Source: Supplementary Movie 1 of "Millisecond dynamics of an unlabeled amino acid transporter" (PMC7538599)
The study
The authors use high-speed atomic force microscopy (HS-AFM) to follow the movements of GltPh, an amino acid transporter from the archaeon Pyrococcus horikoshii. The protein is made in E. coli, purified and put back into artificial lipid vesicles (DOPC/DOPE/DOPS 8:1:1) up to about 300 nm in size. There are no cells and no labels.

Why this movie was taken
It is part of the basic description of the sample, before single transporters are studied. Vesicles containing GltPh were placed on freshly cleaved mica, a flat support, and scanned in buffer; the exact buffer for this movie is not stated. It is a single-panel topography movie seen from above. Colour reports height only: dark brown is low, lighter is higher, and white is highest. A clock in seconds is at top left; it runs from 0 to 65 s over 66 frames, about 1 s per frame. Scale bar 200 nm.

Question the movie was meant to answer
What do the vesicles do on the mica over time, and how do the shape, height and surface texture of the material change, if at all?

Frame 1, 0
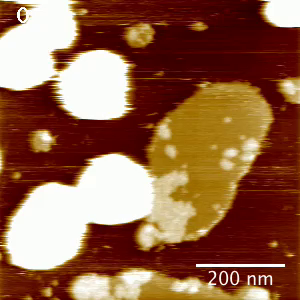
GltPh is a homotrimer. In each subunit a transport domain carries aspartate and sodium ions across the membrane by sliding, elevator-like, against a central scaffold that stays fixed; this is known from other work and is far too fine to see at this scale. Here the transporters sit in lipid vesicles on mica. A vesicle that adheres strongly is expected to flatten, and if tension opens its membrane, it can spread into a supported bilayer, giving the tip a flat, stable view of the proteins. The movie probes whether and how that happens.

At clock 0 the membranes are in two states. Several vesicles, roughly 150–200 nm across, still stand as tall, rounded bodies, probably closed and fluid-filled; their height exceeds the scale, so neither true height nor surface texture can be read. Some touch, but fusion cannot be judged. Beside one pair, a membrane about 350 nm long already lies low and flat, probably a vesicle that opened before filming. Most of it is smooth, as expected of protein-poor lipid, while a higher, rougher, irregular domain next to the tall vesicle is probably densely packed GltPh. The small rounded bumps could be protein clusters, tiny vesicles or lipid aggregates.

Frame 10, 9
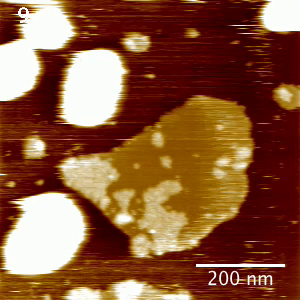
The tall vesicle wedged against the flat membrane has ruptured and become part of it. The two membranes had probably already joined: from clock 3 a low skirt of membrane linked them at the junction, and by clock 4 the patch's opposite margin had bulged outward by about 20 nm while the vesicle still stood tall, as if lipid were flowing across. At clock 6 it slid and smeared partway through the scan, and by clock 7 it lay flat, so the collapse took about a second. Adhesion tension probably opened the membrane, perhaps helped by the scanning tip. Its partner stayed tall behind a bare gap, so the two were separate compartments.

The newly exposed membrane carries rough plateaus like the older domain, separated by smooth lipid, which fits packed GltPh carried within the bilayer. It covers only about the vesicle's former footprint, less than a closed sphere should supply, so some lipid probably flowed into the patch or was lost.

Allowing for drift, the older domain and bumps held position. The smooth bilayer's far corner then drew back by nearly 30 nm between clocks 7 and 9, while the inward corner beside the new membrane began to fill. The lipid margin is fluid; the protein is effectively pinned on this timescale.

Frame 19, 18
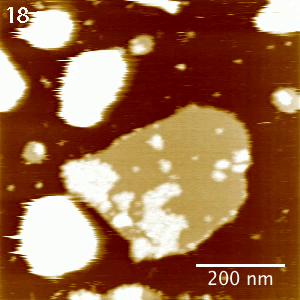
The opened membrane has finished its first rounding and settled, while the closed vesicles beside it keep deforming without bursting. Its far corner drew back a further 15–20 nm by clock 11, probably under edge tension and perhaps with some lipid scraped away by the tip; after about clock 14 the outline hardly changes, held by adhesion across its underside. Plateaus and bumps keep their shapes and spacing throughout, and plateaus from the ruptured vesicle have not dispersed, supporting packed, nearly immobile protein. The whole patch appears higher at clocks 13–14, but bare mica and small neighbours rise with it as tracking clears, so this is not membrane thickening.

The tall vesicles are less firmly anchored. The two in contact had separated by clock 12, so they had not fused. The one below the patch shifted some 30 nm toward it, and from clock 17 its near side meets the protein-rich corner of the patch; whether the membranes have joined there cannot be told. The elongated one was dented at clock 16 and then skewed. Tip pushing probably contributes: ragged edges recur on the same side of several intact vesicles, so raggedness alone need not announce rupture.

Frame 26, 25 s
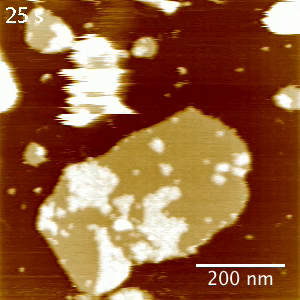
The remaining vesicles are now opening one after another. The one below the patch already lay against its protein-rich corner, and by clock 20 a low skirt of membrane showed along that contact. It ruptured during the scan at clock 21, which caught part of it still tall and the rest already flat, so the collapse took under a second; by clock 22 it lay wholly flat, its smooth lipid continuous with the older bilayer. Its open margin probably joined the patch's, removing costly exposed edge. A last slit between them closed by clock 23, while the older plateaus kept their shapes, which supports fluid lipid around nearly immobile packed protein.

This vesicle brought its own rough domains, a wedge facing the patch and smaller clusters on the far side, probably GltPh already segregated or gathered during collapse. The new membrane again covers little more than the former footprint, so lipid loss or flow into the patch remains likely.

A smaller vesicle was likewise caught half flat at clock 23 and became an isolated patch with a crescent plateau by clock 24, so rupture needs no neighbouring bilayer. At clock 25 the elongated vesicle jumps between scan lines; it is moving or beginning to rupture, probably with tip disturbance contributing.

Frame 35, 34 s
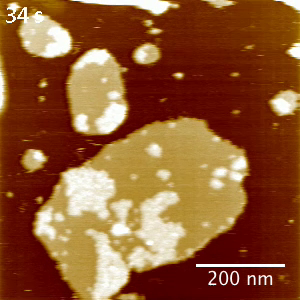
The elongated vesicle has completed its collapse: its instability at clock 25 was rupture, and by clock 26 it lay flat as an isolated bilayer about 130 by 190 nm. It has not joined the large patch despite a narrow strip of bare mica between them, so nearness alone does not cause merging; the open edges probably must touch.

Its GltPh-rich plateaus, probably packed transporters, sit at the two ends with smooth lipid between. A ragged strip along one flank drew into the end cap by about clock 28, and small clusters on the opposite edge gathered into one bump by clock 30. Fresh plateaus can therefore rearrange for a few seconds, qualifying my "nearly immobile"; older ones kept their shapes.

Lipid margins relaxed too. The new patch became more oval, and the large patch's pointed corner blunted between clocks 28 and 30. Edge tension probably drives this by shortening exposed bilayer rim, with tip pushing a possible contributor.

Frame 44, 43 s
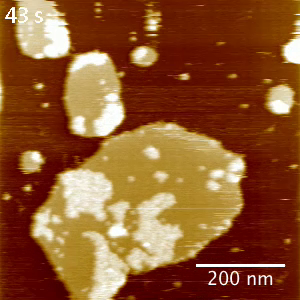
The system is now mostly remodelling fluid lipid rather than opening vesicles. The large bilayer kept its square shoulder on the upper margin until about clock 39; it shortened at clock 40 and became a smooth slope by clock 41, a retreat of roughly 20 nm after allowing for drift. Edge tension probably drove this rounding. The flank facing the elongated patch, still unmerged, had already crept outward by about 13 nm, mostly before the shoulder gave way, so the lost shoulder did not supply most of that bulge. Scan streaks along the margin from clock 39, just before the retreat, suggest that the tip helped. The large packed GltPh plateaus kept their outlines while the lipid edge moved.

A small isolated bilayer, about 60 nm across, became rounder between clocks 40 and 43 as its plateau shifted toward one end. It may have turned as a unit, implying weaker anchorage than the large patch.

The tall vesicle at the upper border vanishes at clock 43, but nearby structures look stretched by a scan distortion, so rupture cannot be inferred.

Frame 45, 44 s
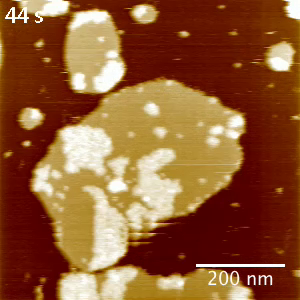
The membranes barely changed over this second. The upper structures shifted together by about 100 nm with their spacing preserved, so the scan window moved rather than the patches. The stretching at clock 43 was probably the start of that move, and the tall vesicle lost then would now lie outside the view, so its fate stays unknown. The wedge looks longer here only because the window was still moving while its lines were scanned.

The shift brings in another opened bilayer, again smooth lipid with rough, probably GltPh-packed plateaus. It nearly meets the tapered end of the large patch, but a thin low line still seems to separate them, so merging cannot be claimed. The elongated patch also remains separate.

The large plateaus away from the wedge kept their outlines, and the upper margin, streaked at clock 43, is now cleaner. The streaks in the notch on the lower margin, beside the wedge plateau, fall on the same stretched lines, so they come from the moving scan and say nothing about the lipid edge there.

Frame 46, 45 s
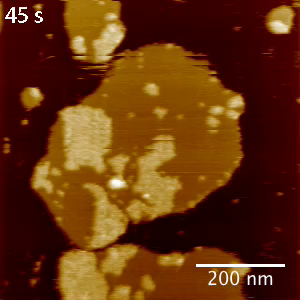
The membranes mostly hold still, and the clearer view now comes from a lower height setting. Mica, lipid and plateaus all darken together, so the bilayer has not thinned. The plateaus no longer saturate: they appear as grainy, nearly level terraces above smooth lipid, which supports one layer of packed GltPh protruding from the membrane. Individual trimers cannot be made out. One compact bump beside them remains much taller, so it is probably a small vesicle or aggregate rather than part of that layer.

The scan window is still moving: the large plateau now appears stretched, while the wedge, drawn out at clock 44, is back near its earlier proportions. Neighbours at the same scan level shift with them, so neither domain has really changed shape.

The notch beside the wedge is clean again and its margin has not advanced. New streaks cross the gap to the elongated patch and also the opposite margin, on lines where the window was moving, so they are evidence neither of merging nor of a disturbed edge. Contact with the newly revealed bilayer remains unresolved.

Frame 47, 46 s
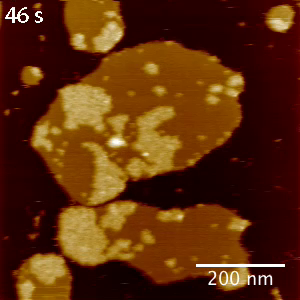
The membranes hold their arrangement over this second. The large plateau returns from its stretched appearance to compact proportions, and neighbouring spacing shortens with it, so the scan distortion is relaxing and the packed GltPh has not reorganised.

The wider view shows that opening and segregation are general outcomes in this sample. The neighbouring bilayer is now almost wholly visible, about 430 nm long, with one broad, grainy plateau at one end, smaller clusters, and smooth lipid elsewhere. Another flat membrane beyond it also carries plateaus. Their openings were not filmed.

On the neighbour's far side, the rim bows inward between two protein-rich protrusions. The packed protein probably pins the edge there while fluid lipid draws back between, though this is a single shape rather than a watched retreat.

The streaks across the gap to the elongated patch have gone now that the window has stopped, and no bridge has formed. A thin low line still separates the large patch's tapered end from the neighbour, arguing against merging.

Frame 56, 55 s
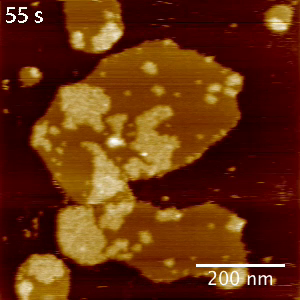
The large bilayer has merged with its neighbour. From about clock 48 a thin lipid fringe crept from the wedge's edge toward the neighbour's adjacent protein cluster, narrowing the low line between them. At clock 52 scan streaks crossed that line; at clock 53 a bridge at lipid height already joined the two, and it persists at clock 55. Once two open rims touch, joining removes costly edge, so the bridge probably grew rapidly sideways from a first contact. The streaks suggest tip contact may have triggered it. The low line partly remains alongside the broad plateau, so the seam is not wholly closed.

The bridge's free margin is now a concave curve, as expected of fluid lipid filling a narrow corner. In the same second that the bridge appeared, the large bilayer's far rim, more than 200 nm away, began to draw back, by up to about 15 nm. Lipid was probably pulled through the patch into the bridge, though the timing alone does not trace it. The packed GltPh of the wedge kept its outline while new lipid filled in beside it, as did the other plateaus, so the merger moved lipid and not packed protein. The elongated patch is still separate.

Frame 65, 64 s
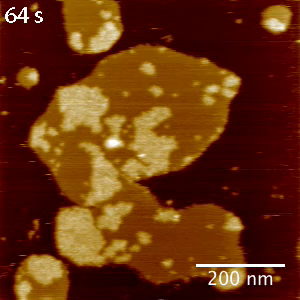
The merger is now lipid flow across a widening neck. The bridge's free margin changed little until clock 57, swept outward at clock 58, and advanced again by about 20 nm at clock 61, after which it nearly stopped. It has moved roughly 40 nm into the mica wedge and now reaches the small protein cluster on the neighbour's rim. Filling this sharp corner shortens exposed edge, so edge tension is probably the driver.

Much of that lipid probably came from the large bilayer's other margins. After allowing for drift, its far-end rim drew back about 20 nm beside the protein clusters, with a clear step between clocks 62 and 64, and the upper margin drew back by about 15 nm. Since just before the merger, the area lost from these margins (about 4,000 nm²) nearly matches that gained by the bridge (about 3,600 nm²), which fits redistribution better than wholesale lipid loss. The four clusters stayed put, leaving a protein-rich protrusion above an inward sweep; this supports protein pinning the edge, now as a watched retreat.

The main plateaus kept their shapes, so the lipids have joined but the packed GltPh has not visibly mixed. A small low slit persists beside the broad plateau, where stiff protein borders may slow closure.

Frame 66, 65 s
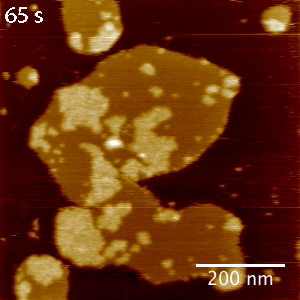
The merged membrane is nearly still over this last second. The bridge's free margin shows no clear further advance, the far-end rim has not continued its retreat, and the elongated patch remains unmerged. The large GltPh plateaus keep their outlines, while a few of the smallest specks in the lipid beside the rim cluster of the large bilayer have changed position by about 10 nm. They may be small groups of transporters, less hindered than the packed domains, but a single step cannot separate diffusion from tip displacement. The low slit beside the broad plateau looks fainter, though a scan streak crosses nearby, so closure cannot be claimed.

Across the movie, tall vesicles opened within seconds into flat bilayers, whose lipid then rounded, merged and flowed over tens of seconds. The packed protein mostly stayed as stable, raised, grainy terraces, a surface suited to closer imaging of transporters, although individual trimers are not resolved here.

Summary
GltPh, a trimeric transporter, sits in fluid lipid vesicles. Adhesion to mica probably strains a vesicle until it opens, after which the bilayer lies flat on the mica and its lipid keeps moving to shorten exposed edge. At clock 0, tall vesicles stood beside membranes that were already flat. One vesicle, linked to the flat membrane by a low skirt from clock 3, collapsed into it at 6–7; a second ruptured at 21 and lay flat and continuous with it by 22; a smaller one collapsed in isolation at 23, and an elongated one followed at 25–26. Rims then rounded. At 52–53 the large bilayer bridged to its neighbour, and by 65 the bridge's free margin had advanced roughly 40 nm into the mica wedge, slowing towards the end, while the large bilayer's far and upper margins drew back. Raised, grainy plateaus, probably tightly packed GltPh, kept their outlines apart from brief rearrangement after rupture. Tip contact may have assisted several of these events.

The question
Tall, closed-looking vesicles become flat supported bilayers, each final collapse taking about a second; these then round, merge and exchange lipid over seconds to tens of seconds. Clocks 6–7, 20–22 and 25–26 show collapse, 7–11 and 39–41 show rounding, and 52–65 show merging. Shape changes greatly, and height falls from above the scale to two main levels: smooth lipid and raised plateaus, best seen from 45 onward. The apparent changes at 13–14 and 45 affect whole fields and are not real thickness changes. Texture changes little once the membrane is flat. The movie answers the question clearly for shape and sequence, but only partly for height and texture: tall vesicles saturate the scale, trimers are unresolved, and tip effects cannot be separated from spontaneous behaviour.

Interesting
First, plateaus stay separate from smooth lipid even after bilayers merge. GltPh may attract itself, or mica may pin it. Segregation is clear, its cause uncertain. Compare protein-to-lipid ratios and less adhesive supports, and image the plateaus at higher resolution for packing order.

Second, lipid moves over hundreds of nanometres while protein stays. When the bridge formed at 52–53 the opposite rim began to retreat at once, and by 64 the area lost from the far and upper margins nearly matched the area the bridge gained. At 62–64 lipid drew back beside rim clusters that stayed. Packed transporters may pin or stabilise open edges. I am moderately confident of flow and pinning, less so of an edge preference of the protein. Map protein position across many patches and vary lipid composition to alter edge tension.

Third, each ruptured vesicle added roughly its former footprint, less area than a closed sphere should supply. Lipid may flow into neighbouring membrane or be lost, the vesicles may have been flattened or broadened by the tip, or a deflated vesicle may lie as two stacked bilayers. Confidence is low without true heights. Use a full height range and low force, with fluorescent lipid to follow total membrane.

